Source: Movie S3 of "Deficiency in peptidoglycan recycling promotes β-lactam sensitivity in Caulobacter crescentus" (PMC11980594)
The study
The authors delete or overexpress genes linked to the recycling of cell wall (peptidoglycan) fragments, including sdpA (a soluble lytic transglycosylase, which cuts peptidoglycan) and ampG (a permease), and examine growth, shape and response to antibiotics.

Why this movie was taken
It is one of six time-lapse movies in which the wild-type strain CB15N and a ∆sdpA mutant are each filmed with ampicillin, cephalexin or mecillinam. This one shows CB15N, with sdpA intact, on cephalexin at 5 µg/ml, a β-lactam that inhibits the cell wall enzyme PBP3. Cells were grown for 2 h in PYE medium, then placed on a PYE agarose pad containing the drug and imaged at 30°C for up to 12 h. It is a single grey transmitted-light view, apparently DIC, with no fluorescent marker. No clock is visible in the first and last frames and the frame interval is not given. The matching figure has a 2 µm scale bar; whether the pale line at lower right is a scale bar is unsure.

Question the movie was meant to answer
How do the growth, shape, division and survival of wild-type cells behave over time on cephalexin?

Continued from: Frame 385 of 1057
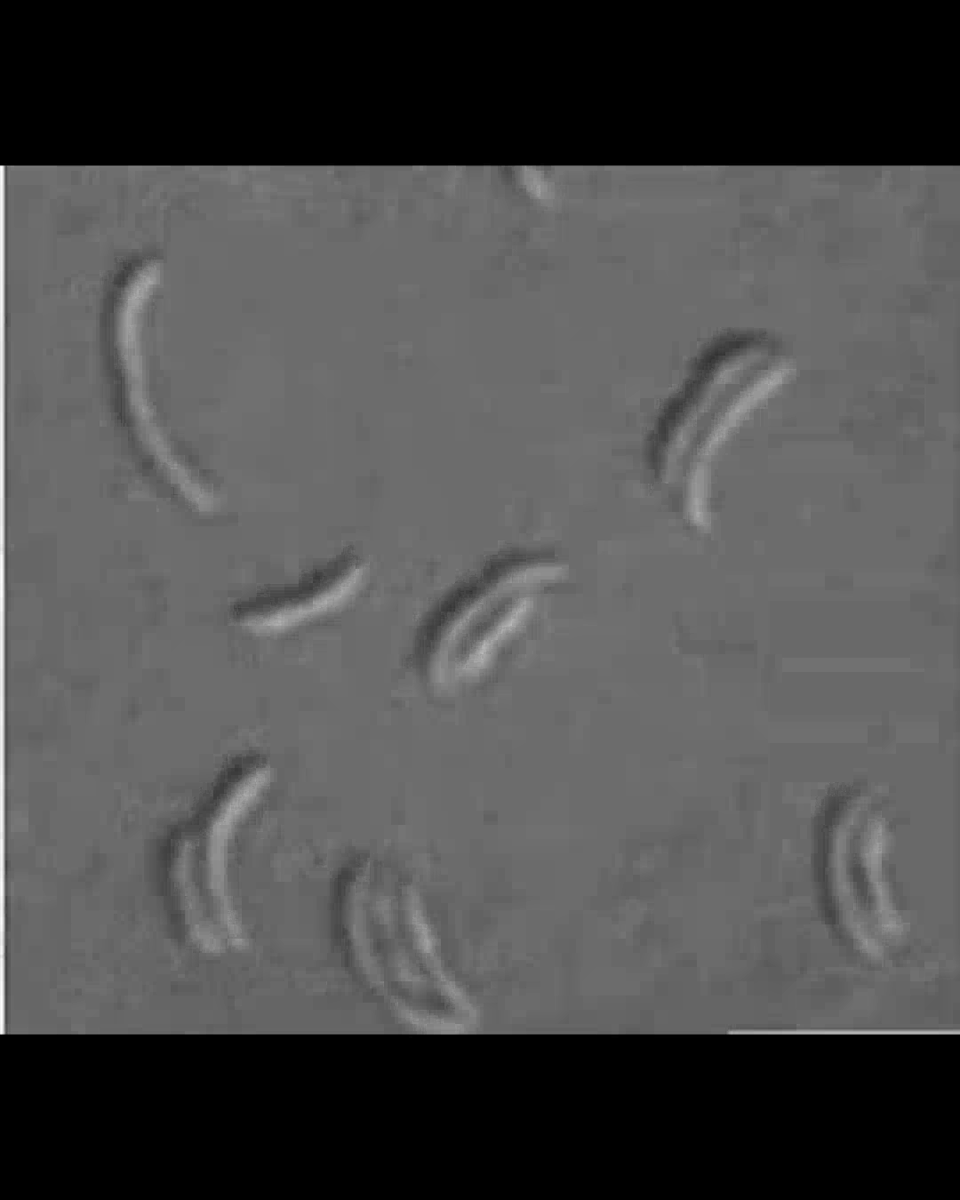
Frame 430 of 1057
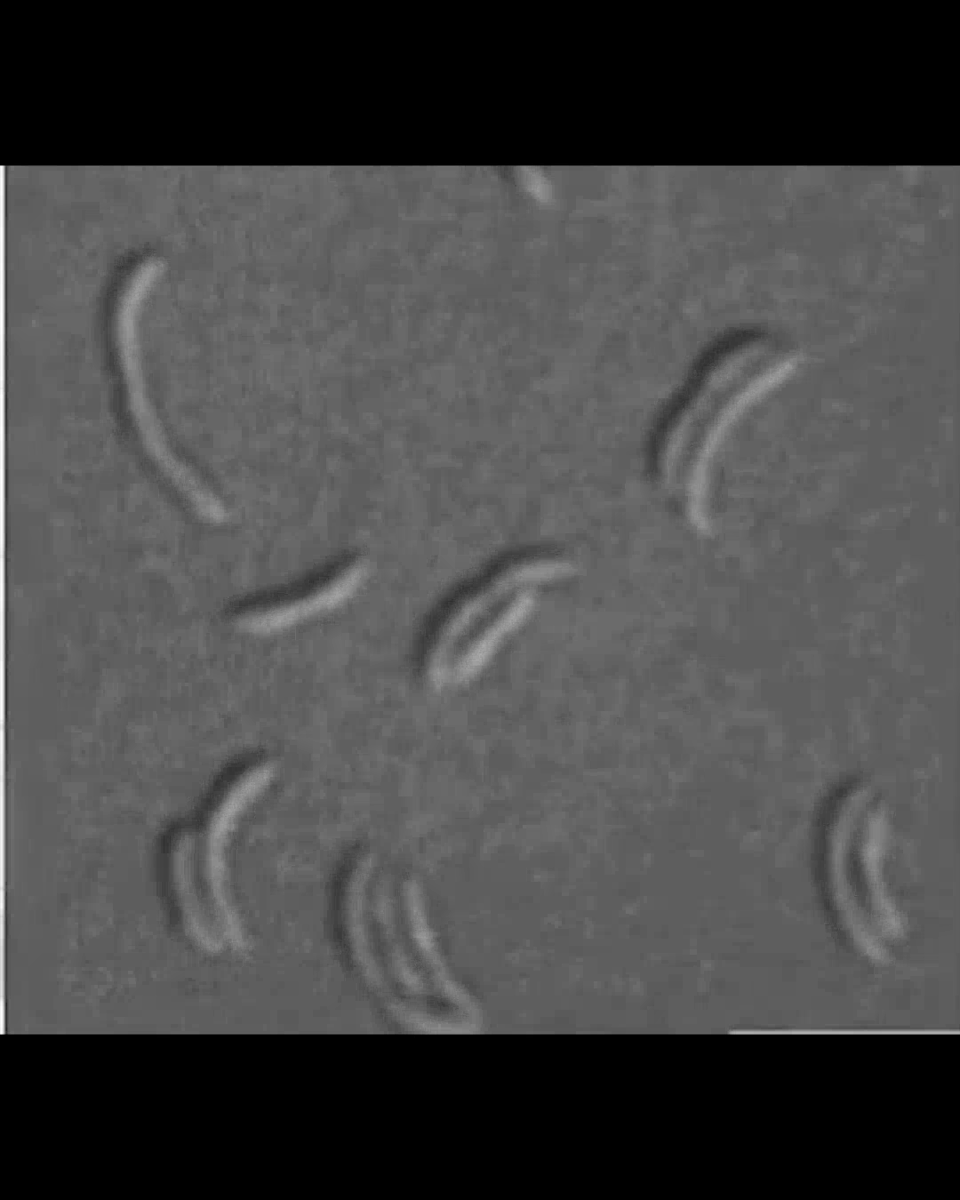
The cells keep converting wall synthesis into length rather than daughters, with no loss of pace. The upper-left cell and the exposed upper-right cell each gain about 10%, and the central single cell about half that. The upper-left cell is now about two and a half times its starting length, and it is still one continuous arc. If the movie spans 12 h, nearly 5 h have passed. A normal *Caulobacter* cell would probably have divided well before then, so delayed growth alone is a poor explanation for the missing divisions.

The central single cell lengthens without deepening its dent, again favouring body curvature over a constriction. The covered upper-right cell keeps its outer notch without cutting through, as a stalled division site might, although a bend could look the same.

Apparent thinning has not clearly progressed, supporting my doubt that it was real. No cell bulges or lyses, so the side wall is still being enlarged without a visible loss of strength.

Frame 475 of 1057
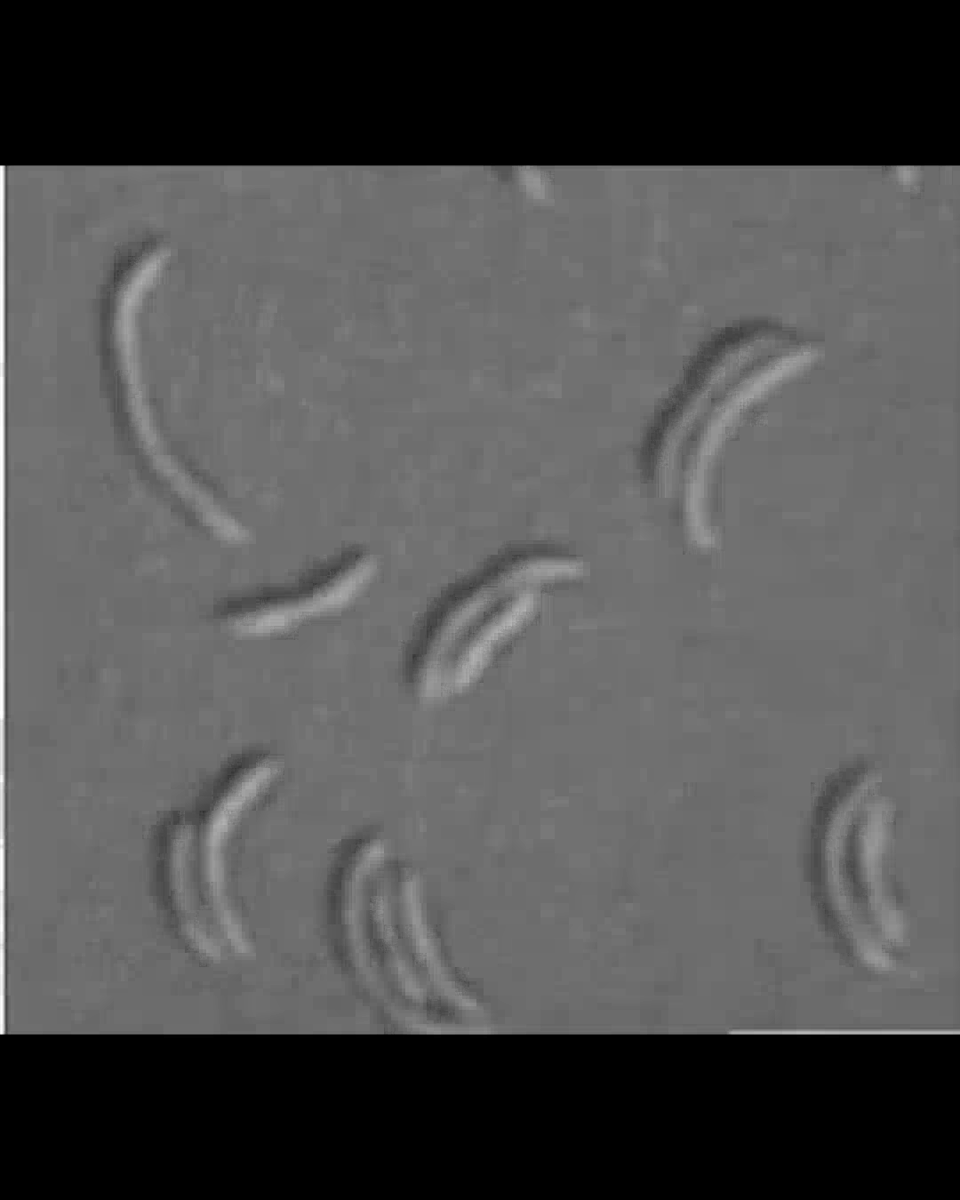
The cells are still building side wall along their length without dividing, and growth shows no sign of running down. The upper-left cell, the exposed upper-right cell, the central single cell and the outer cell of the central pair each gain very roughly 10%, gradually. The long upper-left cell adds more absolute length than the short central one for a similar proportional gain. That fits wall insertion at many sites along the body, though these frames cannot locate the insertion.

The central single cell now bends more distinctly near midcell. Its opposite flank largely follows the bend and nothing cuts through, so curvature remains likelier than constriction; DIC shading makes the flanks hard to compare. The upper-left cell is still one unbroken arc, now about 2.8 times its starting length. No cell bulges or lyses, so the lengthening wall still withstands turgor under cephalexin.

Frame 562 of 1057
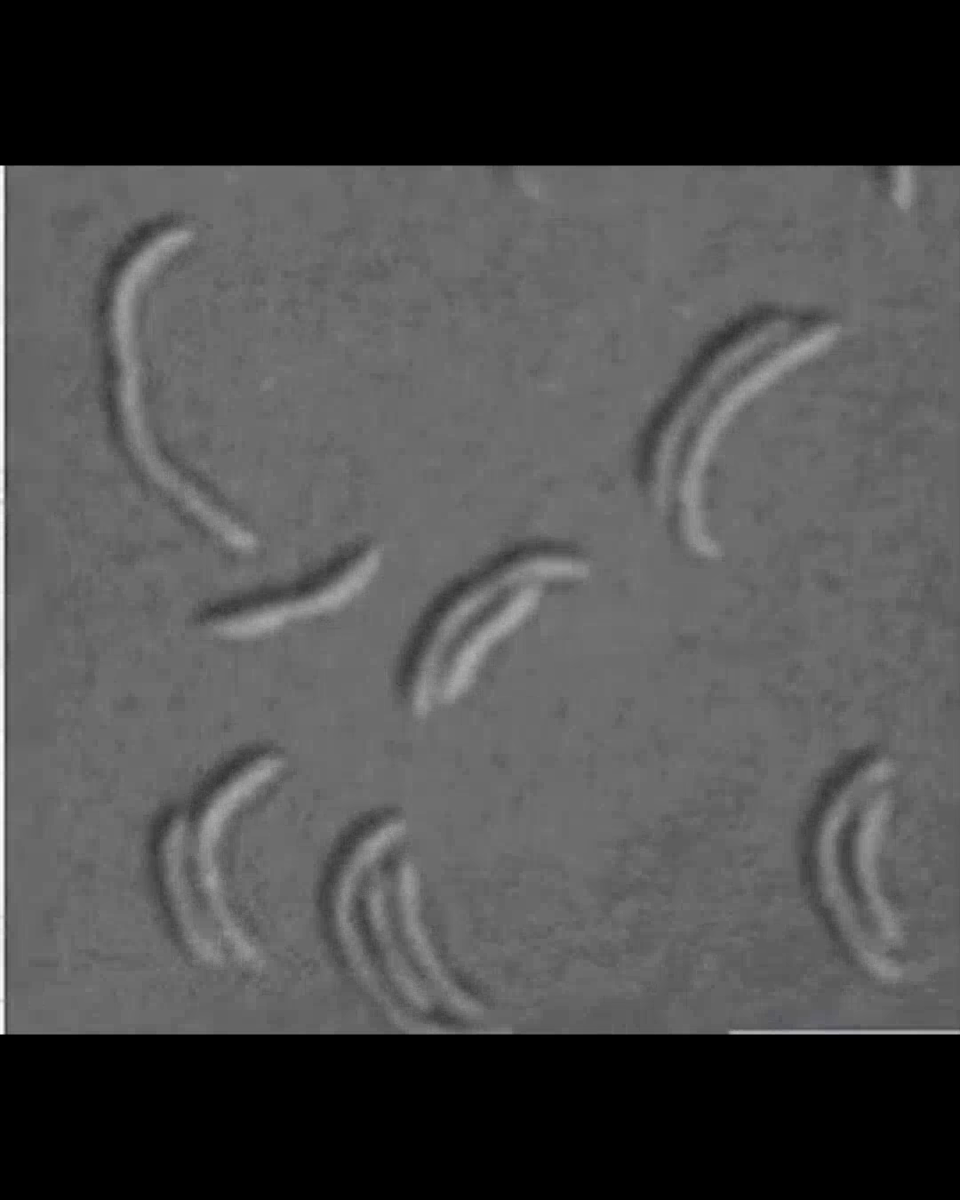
The cells keep elongating without splitting, at about the same proportional pace as before, so cephalexin has still not visibly slowed side-wall growth. The upper-left cell, the exposed upper-right cell and the central single cell each gain about 20%, while the outer cell of the central pair gains somewhat less. If the movie spans 12 h, this interval is about an hour. The central single cell, slow at the outset, now matches the upper-left cell's pace.

The upper-left cell is now more than three times its starting length. It is no longer the smooth arc I described: a slight inflection recurs near midcell, and the end above it hooks more strongly. This could be the old division site persisting as a stalled constriction, or a bend where the filament's two halves curve separately; sharper focus helps reveal it. The upper lower-left sibling shows a similar faint irregularity along its body. Neither cuts through.

The added length still follows the cells' curvature, probably because crescentin keeps biasing wall growth. No cell bulges or lyses.

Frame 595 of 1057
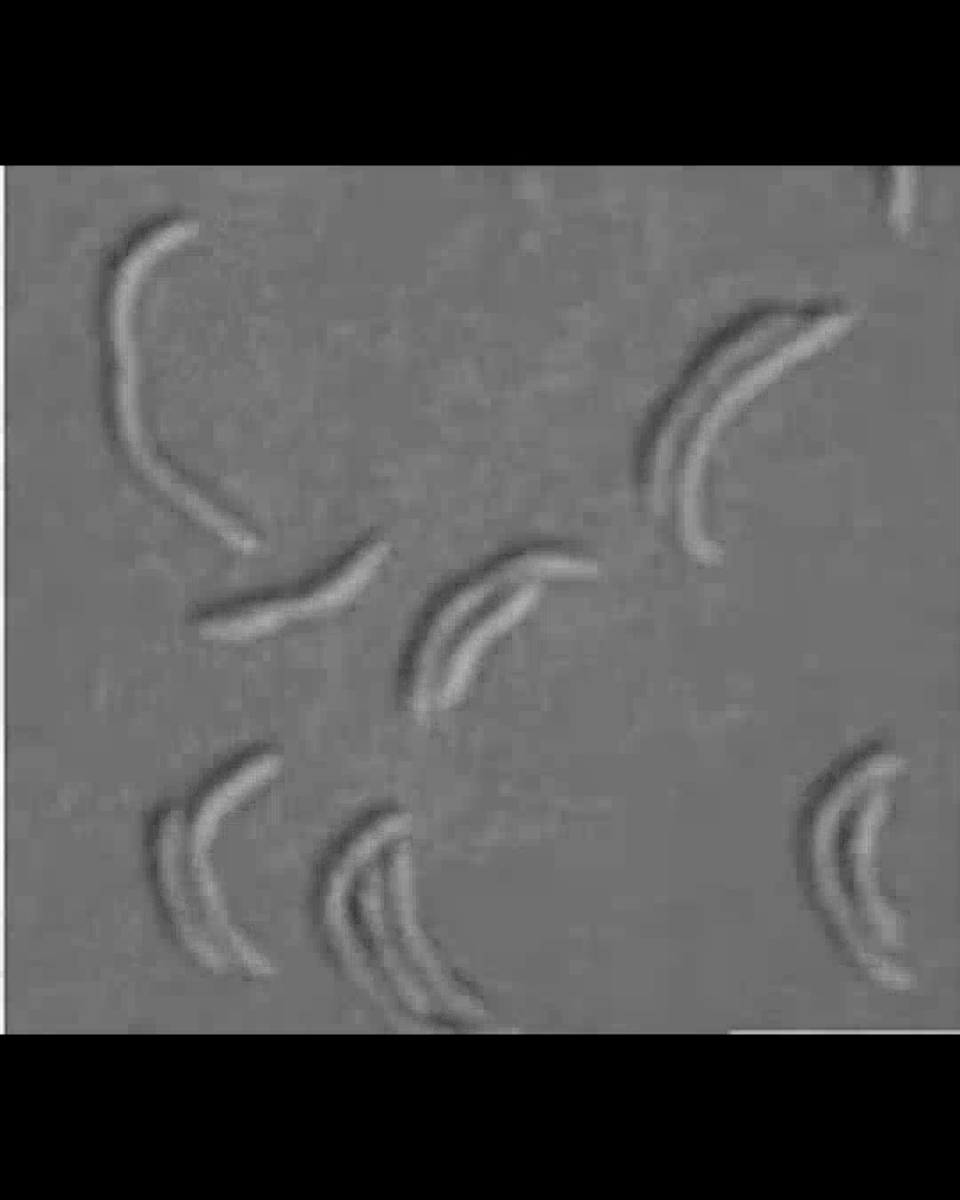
The cells continue to elongate without dividing, adding a few percent to perhaps 10% over what would be about 20 minutes if the movie spans 12 h. The upper-left cell gains least, near the limit of measurement, while the exposed upper-right cell and the central single cell extend more clearly. Much of the gain appears late, together with an abrupt image change, so it should not be read as a growth burst.

In the lower-centre trio, the inner cell's upper end now reaches the hooked tip of its outer neighbour. Elongation within an adhering or confined group probably brings these poles together, so their contact is not a sign of division.

The upper-left inflection now looks softer and has not deepened. A stalled constriction remains possible, but softer focus prevents a firm choice between that and bending. No cell bulges or lyses.

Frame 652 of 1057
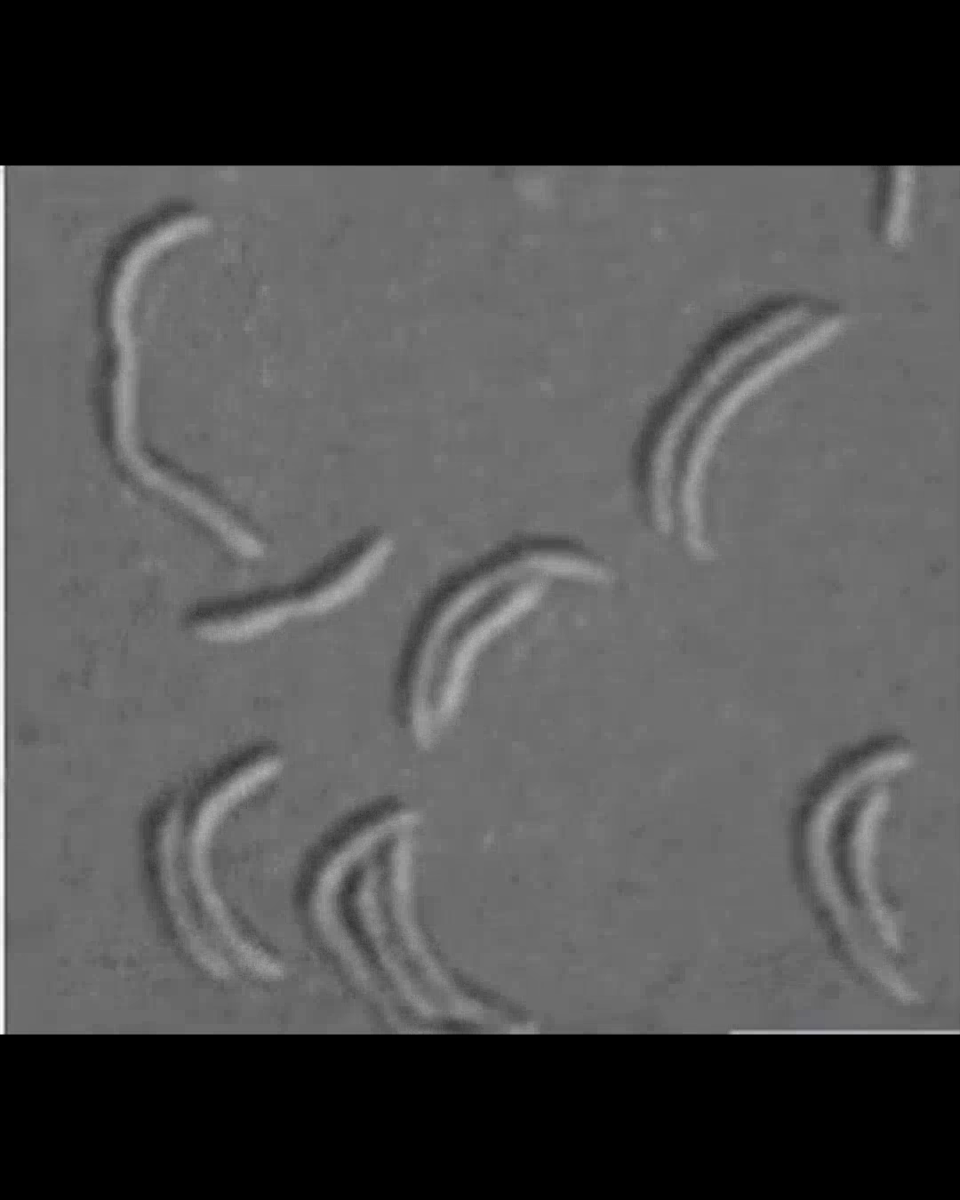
The cells are still inserting side wall without dividing, but the fastest growers are slowing and gains are now uneven. The outer cell of the central pair extends at both ends by roughly 10%, the central single cell by about 8% and the upper-left cell by about 7%, which for the upper-left cell is roughly half its earlier rate. The exposed upper-right cell shows no net gain while its covered partner lengthens, so its growth has probably slowed sharply, though its changing end curvature may hide some length.

In the lower-centre trio, the outer cell bows outward into a sharper bend as it lengthens. Contact or adhesion near its poles probably restrains them, so added wall makes the cell buckle.

The upper-left cell's midcell inflection persists in sharper focus and its lower bend tightens. The inflection therefore seems real, but it does not cut through and could be a stalled constriction or a kink. By contrast, the covered upper-right cell and the upper lower-left sibling now look smooth, so I withdraw the constriction readings there. No cell bulges or lyses.

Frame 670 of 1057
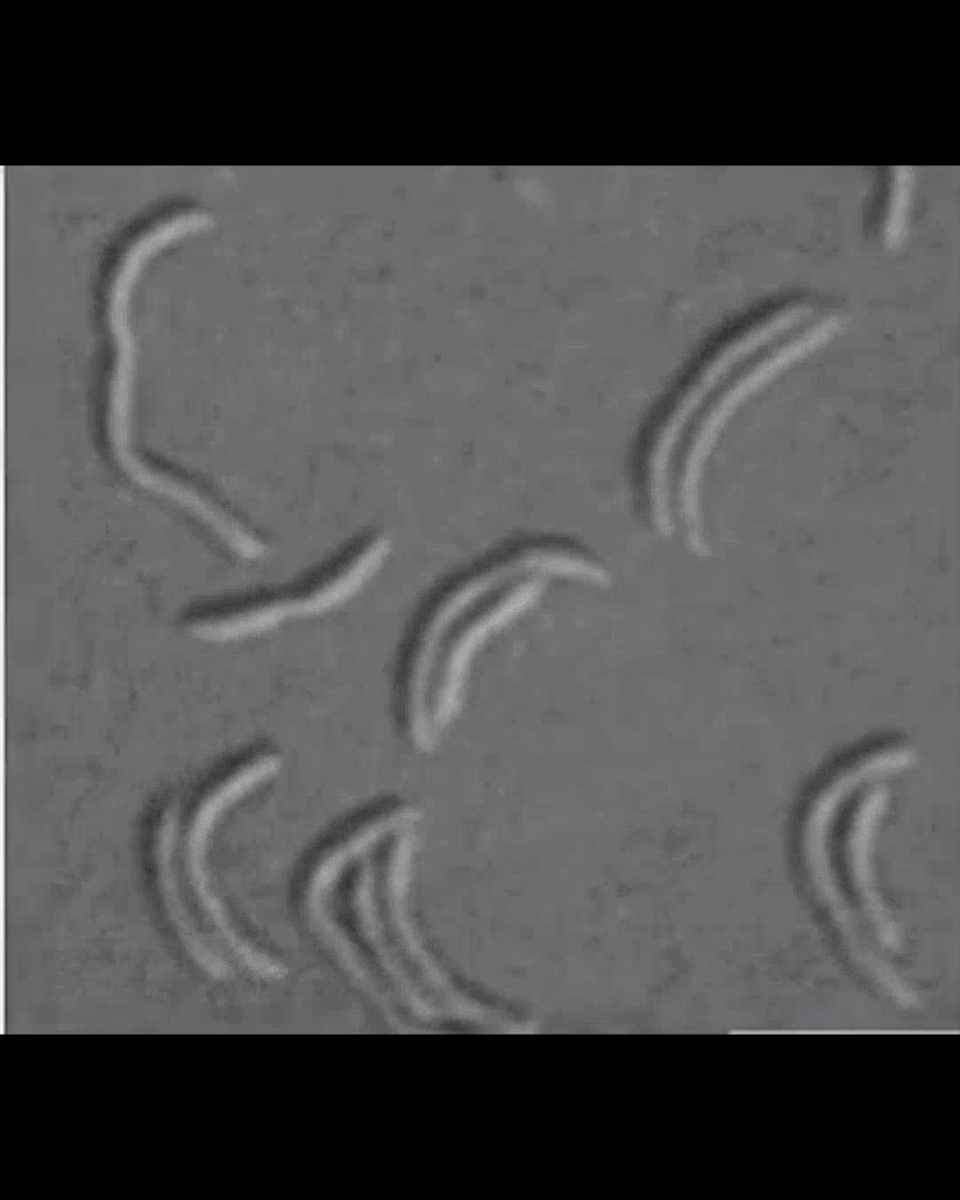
The cells add little measurable length over this short interval, about 12 minutes if the movie spans 12 h, and none divides. The central single cell extends by a few percent, mostly at its free end away from the central pair, so side-wall synthesis is still running there. The exposed upper-right cell again shows no clear gain, which keeps slowing growth possible but does not establish it.

The upper lower-left sibling again shows a small kink in its lower half, persisting through the later part of the interval, so my withdrawal of a possible constriction there was premature. It could be a stalled division site where PBP3 cannot complete the septum, or a local bend against its neighbour; a slight focus change may simply have exposed it. The upper-left cell likewise keeps its midcell inflection without cutting through.

The trio's outer cell remains sharply bent but intact. No cell bulges or lyses, so even strongly curved walls still hold turgor.

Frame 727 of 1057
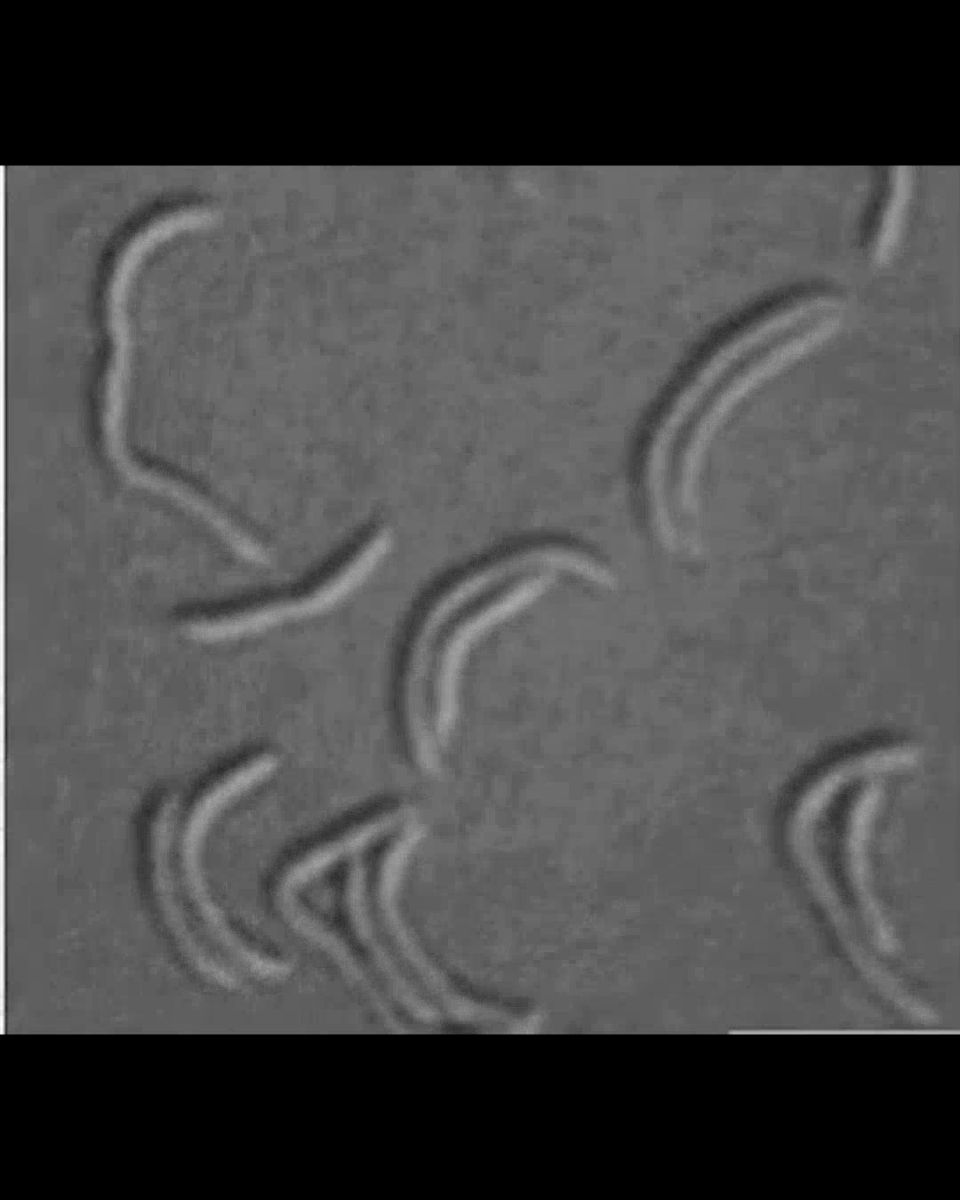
The cells are still lengthening by side-wall growth without dividing, and growth is now clearly uneven within groups. The inner cell of the central pair gains about 20%, while the outer one pushes its lower pole clearly past it; the covered upper-right cell gains at both ends until it is nearly flush with its neighbour. The exposed upper-right cell adds no length, and its lower end dims until only a faint stub marks the old pole while its partner keeps its contrast. That cell has probably stopped growing. Its end may have lifted out of focus or lost content; contrast alone cannot say which.

The outer lower-right cell now bows away from its partner into a sharper bend near its upper end, while the trio's outer cell folds further. Both changes are gradual, as expected if added wall accumulates in a cell whose ends are held by contact or adhesion to the pad or a slower-growing neighbour.

The upper lower-left sibling's kink has softened, which favours bending over a stalled constriction; the upper-left cell's inflection persists uncut. No cell bulges, and none abruptly loses its outline, so even the tightly folded walls still hold turgor.

